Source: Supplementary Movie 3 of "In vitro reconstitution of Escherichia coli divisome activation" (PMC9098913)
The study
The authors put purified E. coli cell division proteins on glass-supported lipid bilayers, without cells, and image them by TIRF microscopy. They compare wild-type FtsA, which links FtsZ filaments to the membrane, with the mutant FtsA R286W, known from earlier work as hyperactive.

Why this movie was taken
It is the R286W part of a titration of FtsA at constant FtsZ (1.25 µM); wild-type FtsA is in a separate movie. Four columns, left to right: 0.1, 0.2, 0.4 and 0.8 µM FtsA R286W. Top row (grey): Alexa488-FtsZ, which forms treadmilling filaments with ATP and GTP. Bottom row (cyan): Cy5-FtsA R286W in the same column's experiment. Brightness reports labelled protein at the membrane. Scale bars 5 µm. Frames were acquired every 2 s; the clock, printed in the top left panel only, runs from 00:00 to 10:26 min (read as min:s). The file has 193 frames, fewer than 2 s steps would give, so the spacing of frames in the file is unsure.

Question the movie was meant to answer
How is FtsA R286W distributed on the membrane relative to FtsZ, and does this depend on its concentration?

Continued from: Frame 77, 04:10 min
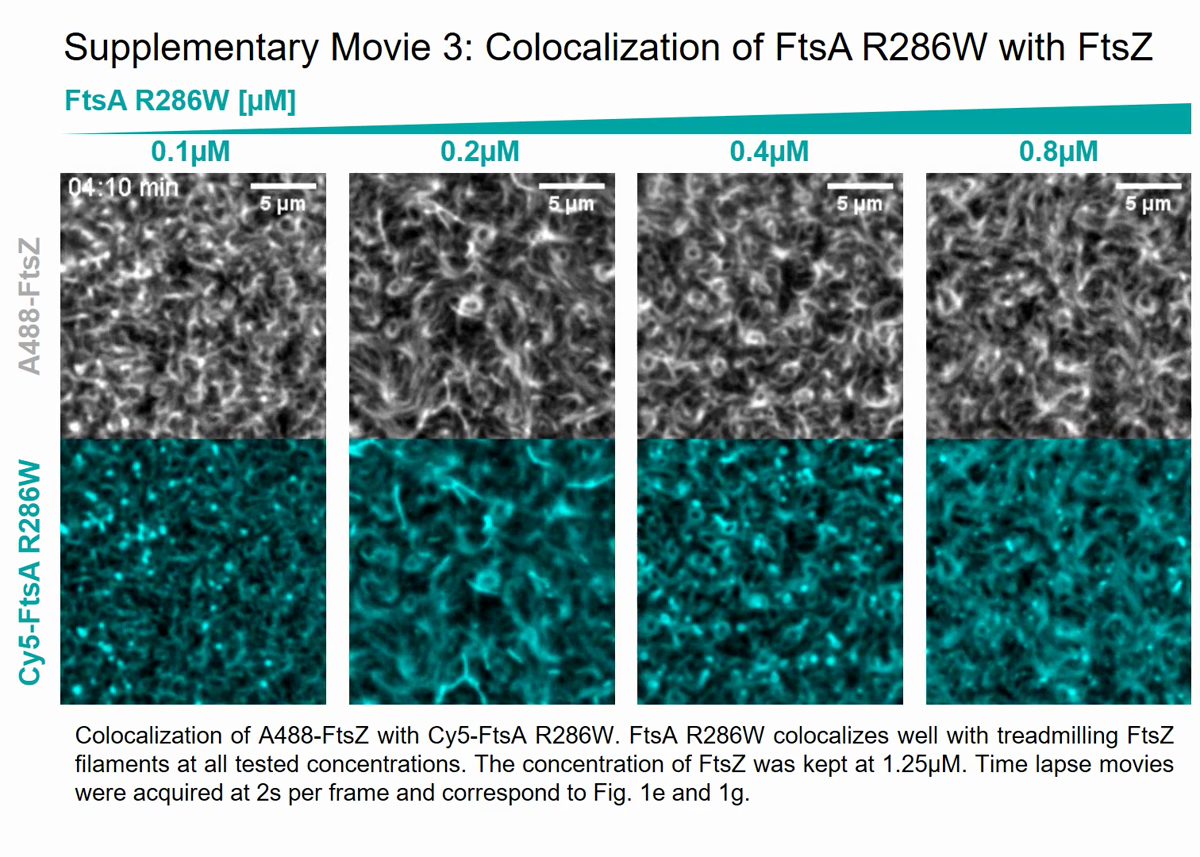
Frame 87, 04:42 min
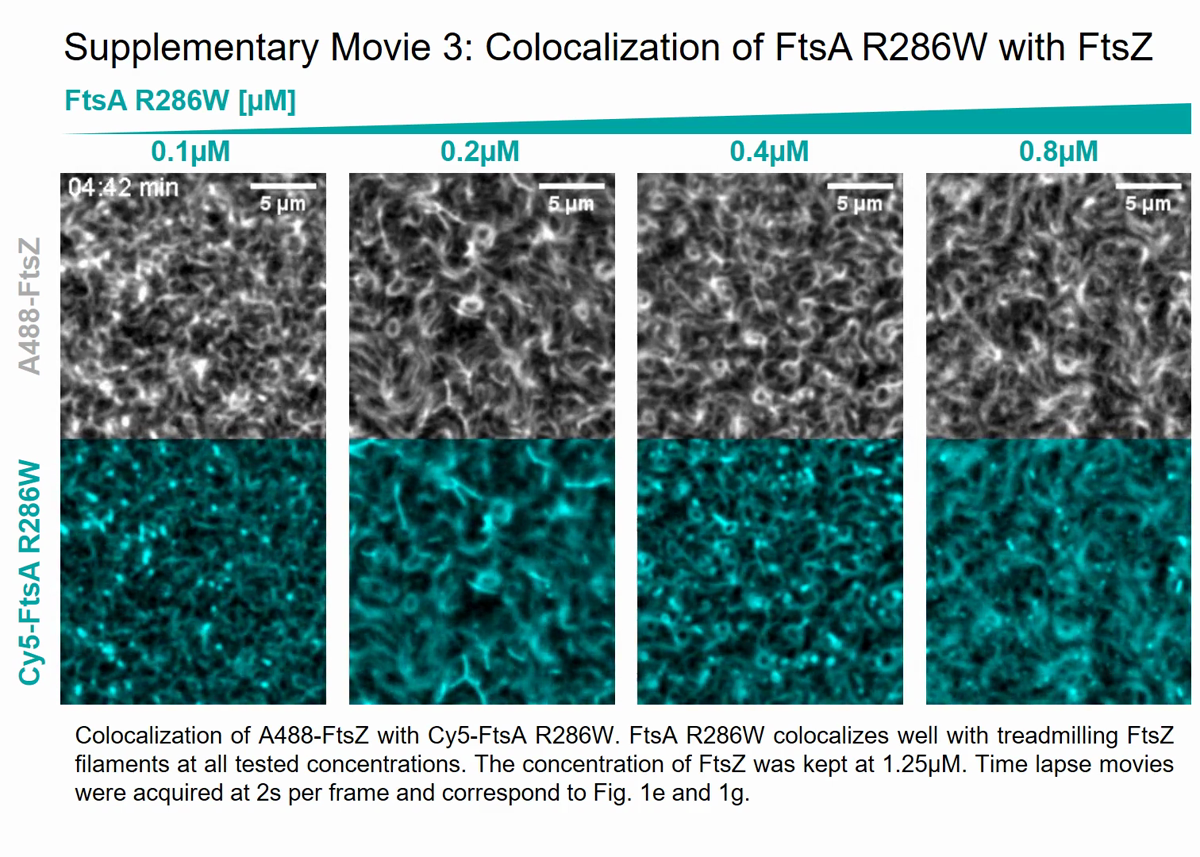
FtsZ keeps exchanging open areas for filaments, and FtsA R286W vacates and reoccupies membrane with it. At 0.8 µM a long sparse strip has been deepening since about 03:30; FtsZ there drops from about 70% to below 60% of the average and FtsA follows from about 80% to below 70%. At 0.2 µM a gap beneath the persistent ring deepens in both proteins to about a third of the average by 04:27. Paired losses like these fit an anchor that leaves when its filaments do, although bundles moving sideways would also clear FtsA.

At 0.4 µM the gap seen at 04:10 refills in both proteins over about 30 s, and FtsA threads and small rings match the FtsZ rings across the field.

The slow structures endure: at 0.2 µM the ring, bar and fork outlast an adjacent swirl that tightens, then loosens. At 0.1 µM FtsZ gathers into a wedge-shaped cluster, doubling there since about 03:50, and FtsA doubles at the same place. Even scarce anchor can therefore accumulate with new filaments, while most FtsA puncta stay put.

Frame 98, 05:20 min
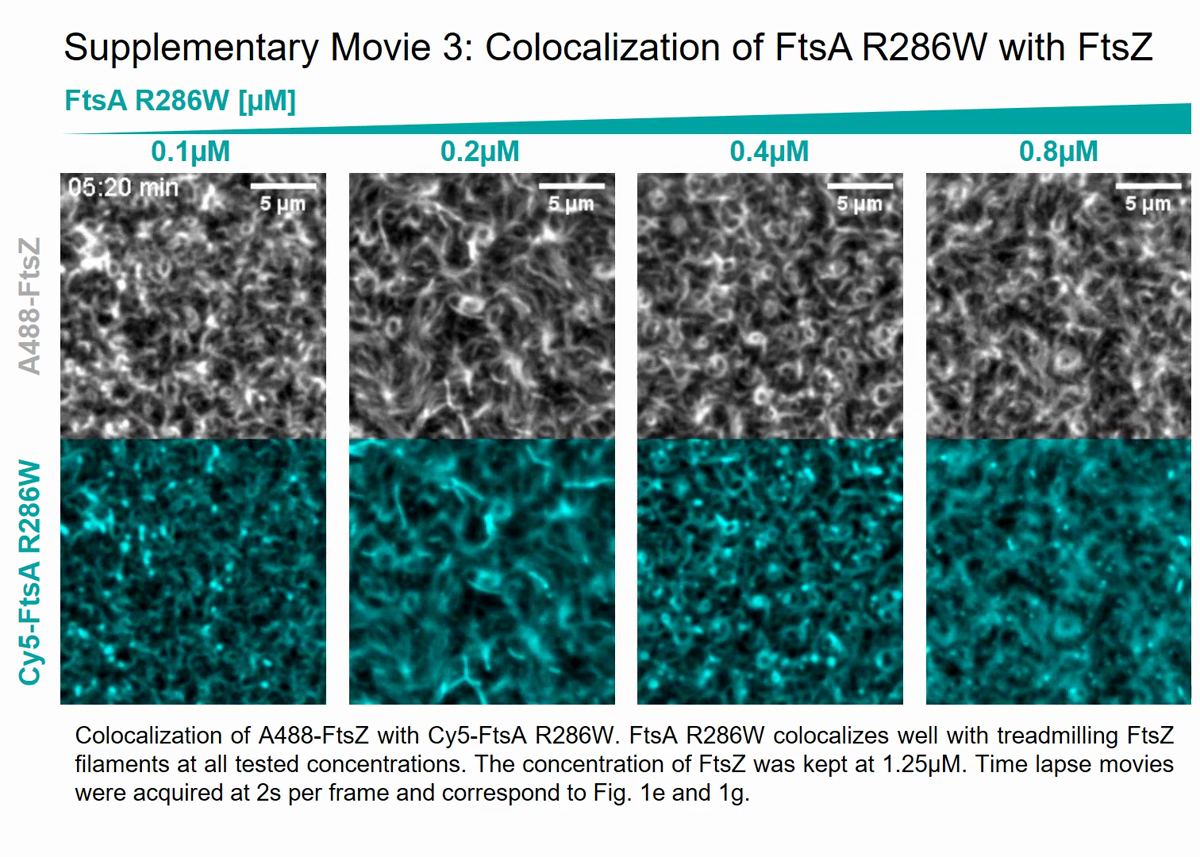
FtsZ at 0.1 µM builds up a bright patch beside the long-lived row of paired puncta, and FtsA R286W builds up with it. FtsZ there climbs from about 1.7 to 1.95 times the average and FtsA from about 1.8 to 2.0, most of it in an FtsA-rich cluster that was already present. The wedge-shaped cluster loses its compact outline over about 30 s, but the place stays rich in both proteins. Sites like these probably offer anchoring where filaments collect, and the anchor's own amount changes as they do.

At 0.8 µM, FtsZ curls wavy bundles into round loops again. The bright ring beside the sparse strip is the one that has held its place since about 00:40, now larger, and FtsA outlines it as before. The strip is still depleted in both proteins, having been emptiest around 05:00.

At 0.2 µM, FtsZ reworks its swirl around the persistent fork, bar and main ring, but a smaller ring fades in both proteins, so rings here vary in lifetime. FtsZ at 0.4 µM stays ring-rich, with FtsA on the rings.

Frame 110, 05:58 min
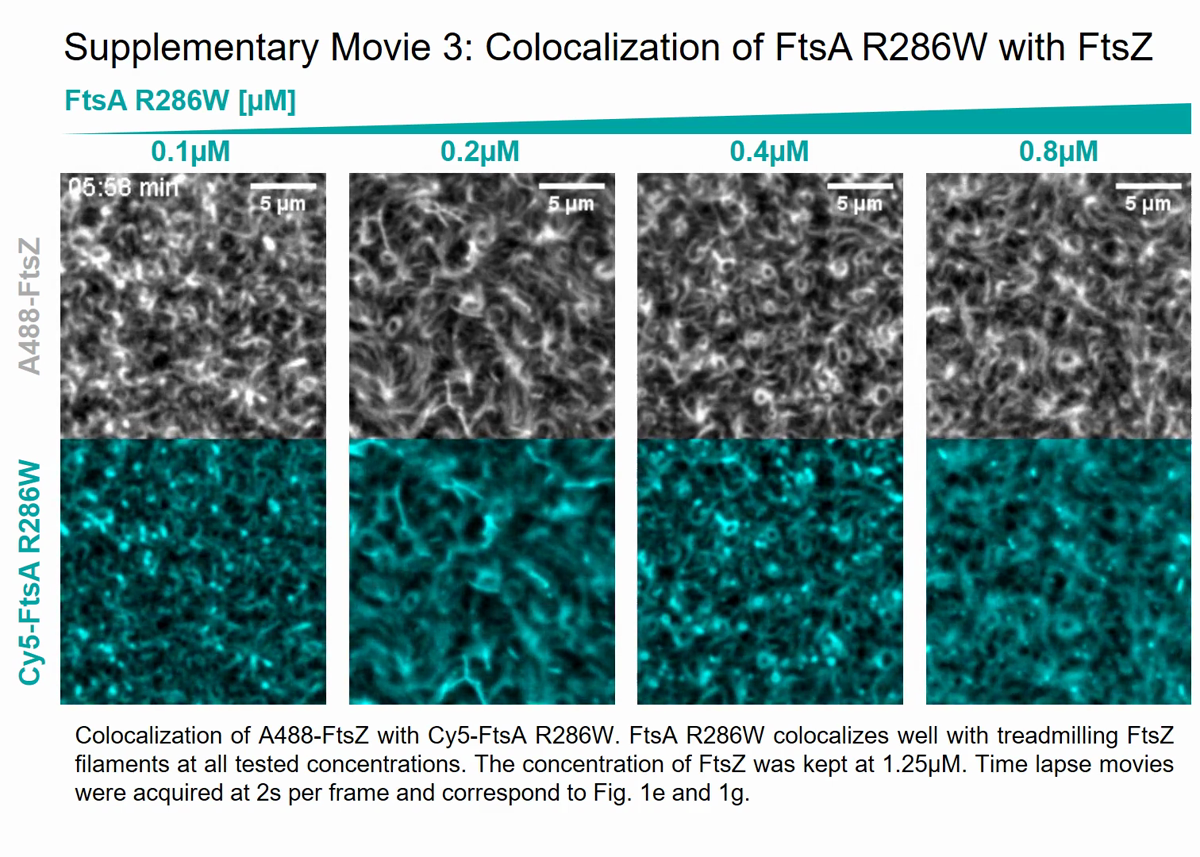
FtsZ at 0.8 µM anchor begins to rebuild filaments across the long sparse strip, and FtsA R286W returns with it. FtsZ there has recovered from about half to two thirds of the average since 05:00 and FtsA from 60% to just over 70%, so by 05:58 the strip is only partly refilled. The two proteins rise together, the reverse of their paired loss before 04:42, which suggests the mutant vacates and reoccupies membrane along with FtsZ. The bright ring beside the strip stays closed in both proteins, more than five minutes after it became recognisable, though it is dimming.

At 0.1 µM, FtsZ thins the bright patch near the row of paired puncta and FtsA declines there by somewhat less, leaving its brightest puncta in place. Elsewhere a compact FtsZ cluster forms with FtsA beneath it. FtsZ thus probably collects at and leaves anchor-rich sites repeatedly, carrying part of the anchor with it.

At 0.2 µM the bar and fork hold in both proteins as FtsZ redraws the swirl beside them, though FtsA is slowly losing focus. At 0.4 µM, FtsZ remains ring-rich, with FtsA on the rings.

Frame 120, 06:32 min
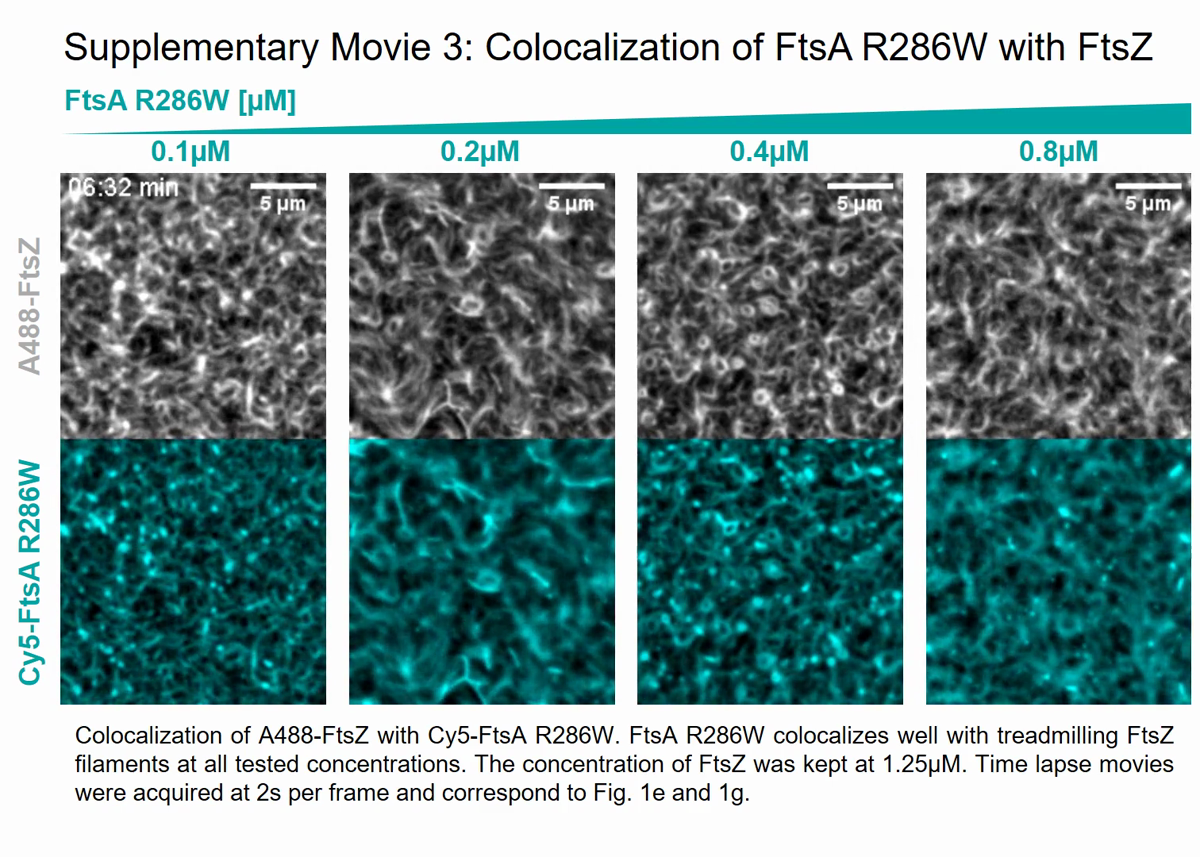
FtsZ at 0.8 µM anchor is thinning the ring beside the former sparse strip without yet opening it. Both proteins lose about 15% there, but the outline is still closed at 06:32, nearly six minutes after it appeared. The strip itself has climbed to about 80% of the average in both. Around ring and strip, FtsZ now lies in finer, wispier streaks, and FtsA has the same streaky layout, as expected if the mutant redistributes when its filaments do.

The long-lived ring low in the 0.4 µM field shows how a ring can last. Over about a minute around 06:10, denser stretches of FtsZ travel round it at roughly 30 nm per second, and FtsA density travels the same way at a similar speed. That is what treadmilling around a closed track should look like, with the anchor exchanging to keep up.

At 0.1 µM, FtsZ disperses much of the clustering near one edge and spreads into a finer mesh of curls around a small open patch; FtsA shows the same mesh between its puncta. At 0.2 µM the bar, main ring and fork endure in both proteins, while both gather further at the convergence point of the neighbouring swirl.

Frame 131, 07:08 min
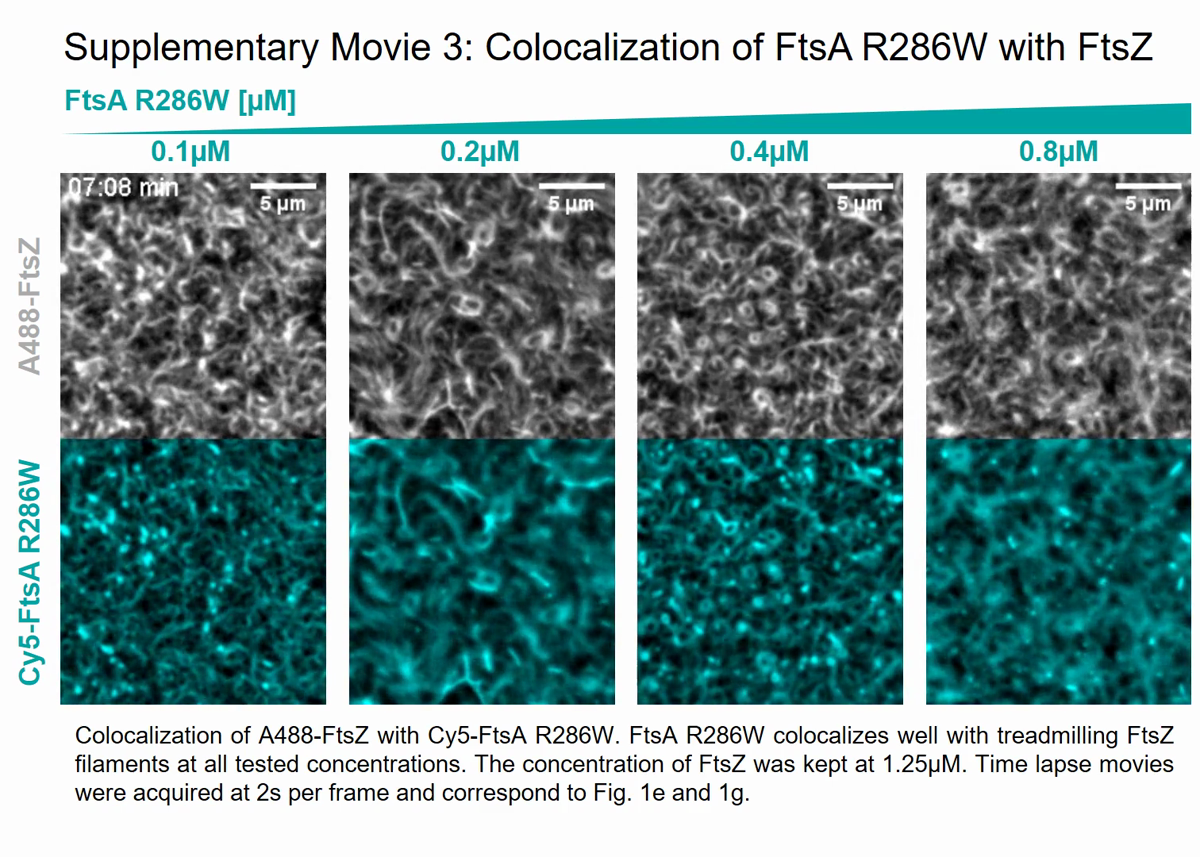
FtsZ at 0.1 µM anchor fills in along one edge of the field, and FtsA R286W fills in with it. From 06:32 to 07:08 FtsZ there rises from about 1.1 to 1.5 times the average and FtsA by the same amount. Near the opposite edge a gap closes, FtsZ recovering from about half the average to the average and FtsA from under 0.7 to almost 0.9. Elsewhere the open patch lengthens and then partly fills, while the FtsA-rich cluster near the row of puncta hardly changes. Local loss balanced by new assembly would explain this, with most of the anchor moving with the filaments and a lasting minority staying.

At 0.2 µM the bar, main ring and fork hold in both proteins, while FtsZ extends a curved bundle beside the bar into a long arc, and FtsA marks its whole length. The swirl's convergence point stays bright in both.

At 0.4 µM many small rings persist, including the low one, with FtsA on them. At 0.8 µM FtsZ replaces its streaks with shorter curls and the long-lived ring is loosening. FtsA is hazier there from focus, but its pattern still matches FtsZ.

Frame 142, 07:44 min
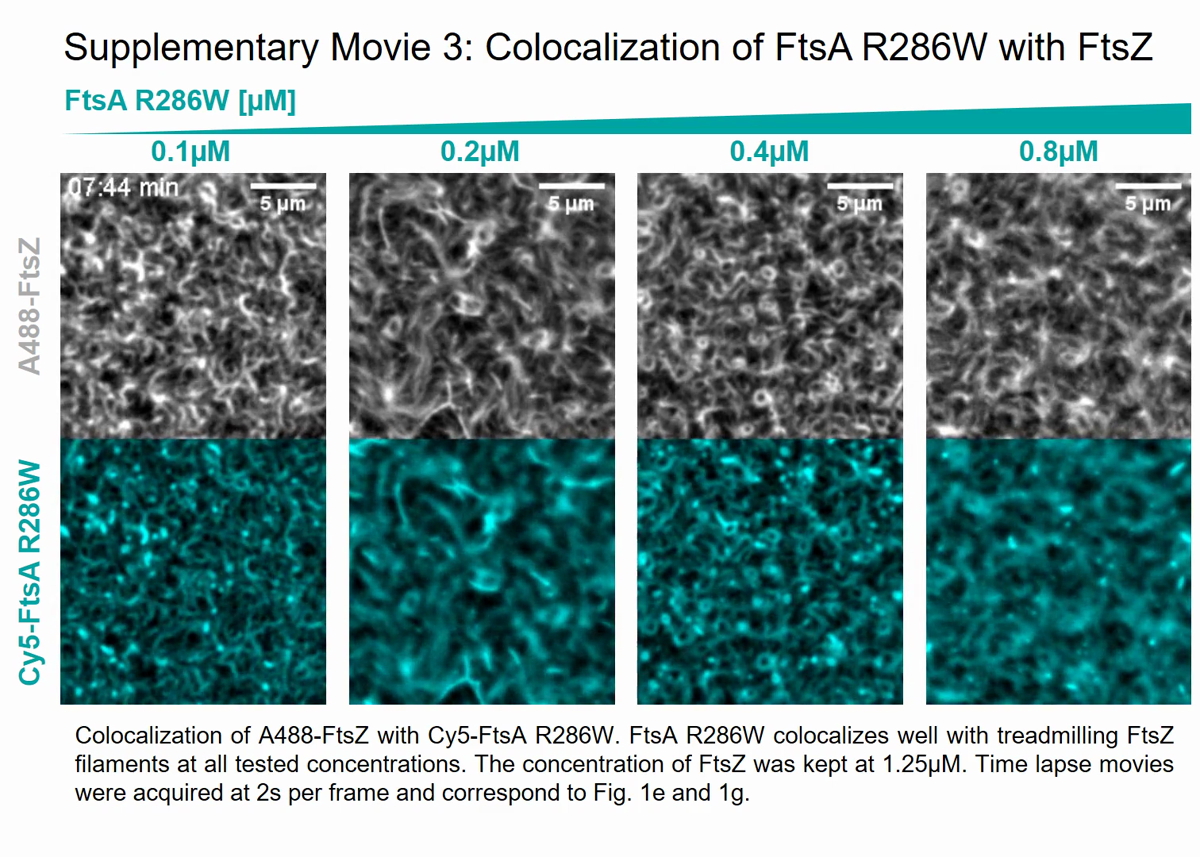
FtsZ at 0.2 µM anchor keeps the long arc it extended alongside the older bar, and FtsA R286W marks both. The two barely move from 07:08 to 07:44, and the bar still ends in a small loop that is clear in FtsZ. An arc that grows into place and then stays looks more like local assembly or bundling of filaments, with the mutant recruited onto them, than sideways sliding of the old bundle. The main ring and the fork hold in both proteins, although FtsA continues to soften with focus.

At 0.8 µM, FtsZ finally gives up the ring that had lasted more than six minutes. Density at its site falls below the field's average by 07:44, in FtsA as in FtsZ, so anchor leaves when even a durable ring dissolves. FtsZ coarsens into bands there, and hazy FtsA follows them at low resolution.

At 0.1 µM, a gap near one edge deepens in both proteins, to about a third of the average in FtsZ and 40% in FtsA, and is still open at 07:44. FtsZ also forms a long, wavy filament that FtsA traces, while the paired puncta remain. At 0.4 µM the low ring endures in both proteins among shifting curls.

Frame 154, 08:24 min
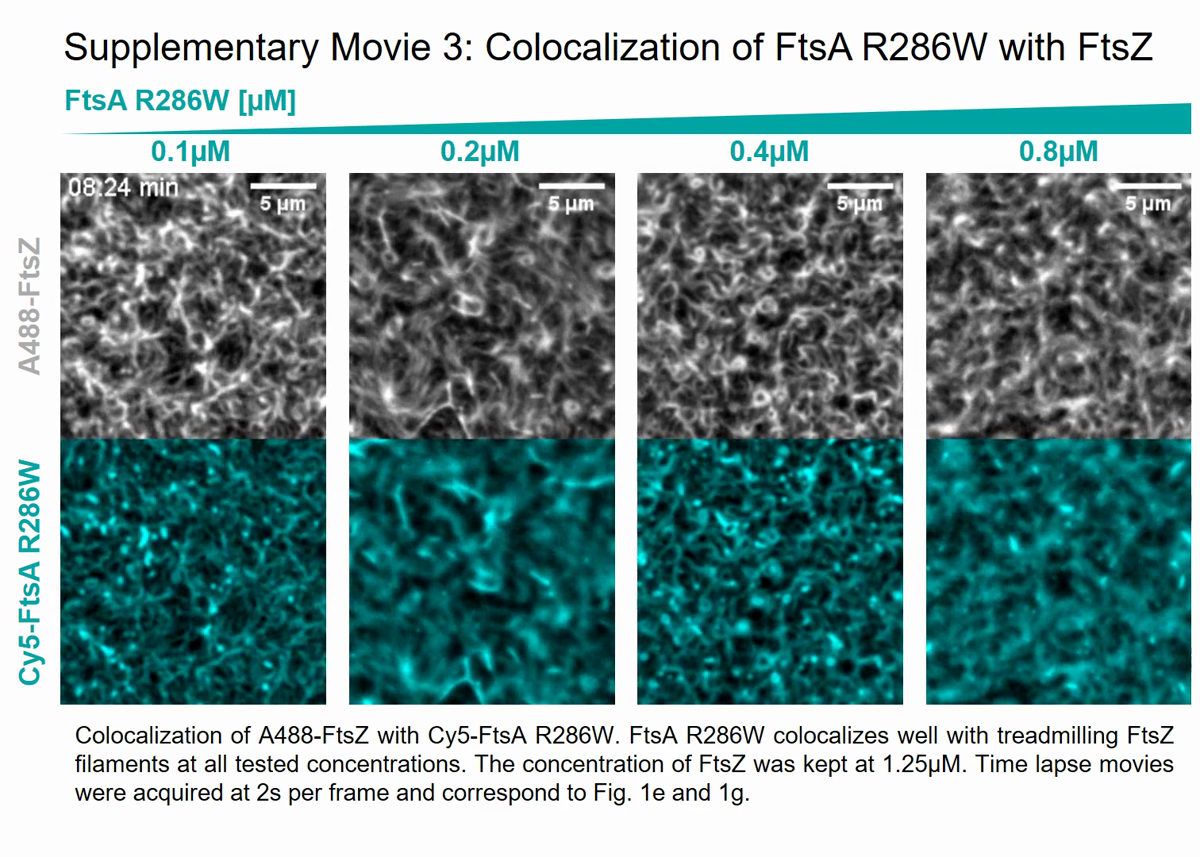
FtsZ at 0.1 µM anchor is joining its short, clustered filaments into longer, branching strands. By about 08:10 it has opened a gap that lasts to 08:24, bordered by these strands; over the preceding minute FtsZ there falls from about 90% to 40% of the average and FtsA from about 90% to 50%. FtsA R286W marks the strands as thin threads while many puncta remain. Lateral bundling would probably draw filaments together and clear membrane beside them, though local disassembly with new growth elsewhere could do the same.

At 0.2 µM the older bar shortens and straightens over the interval in both proteins, so even slow bundles are reshaped with the anchor still on them. The long arc beside it begins to fray at one end. The main ring and the fork endure.

At 0.8 µM FtsZ breaks its bands into finer curls around a small gap, and FtsA, though still hazy, is depleted at the same spot. At 0.4 µM FtsZ reshuffles curls and rings, with FtsA on the same threads and loops, and the low ring stays closed.

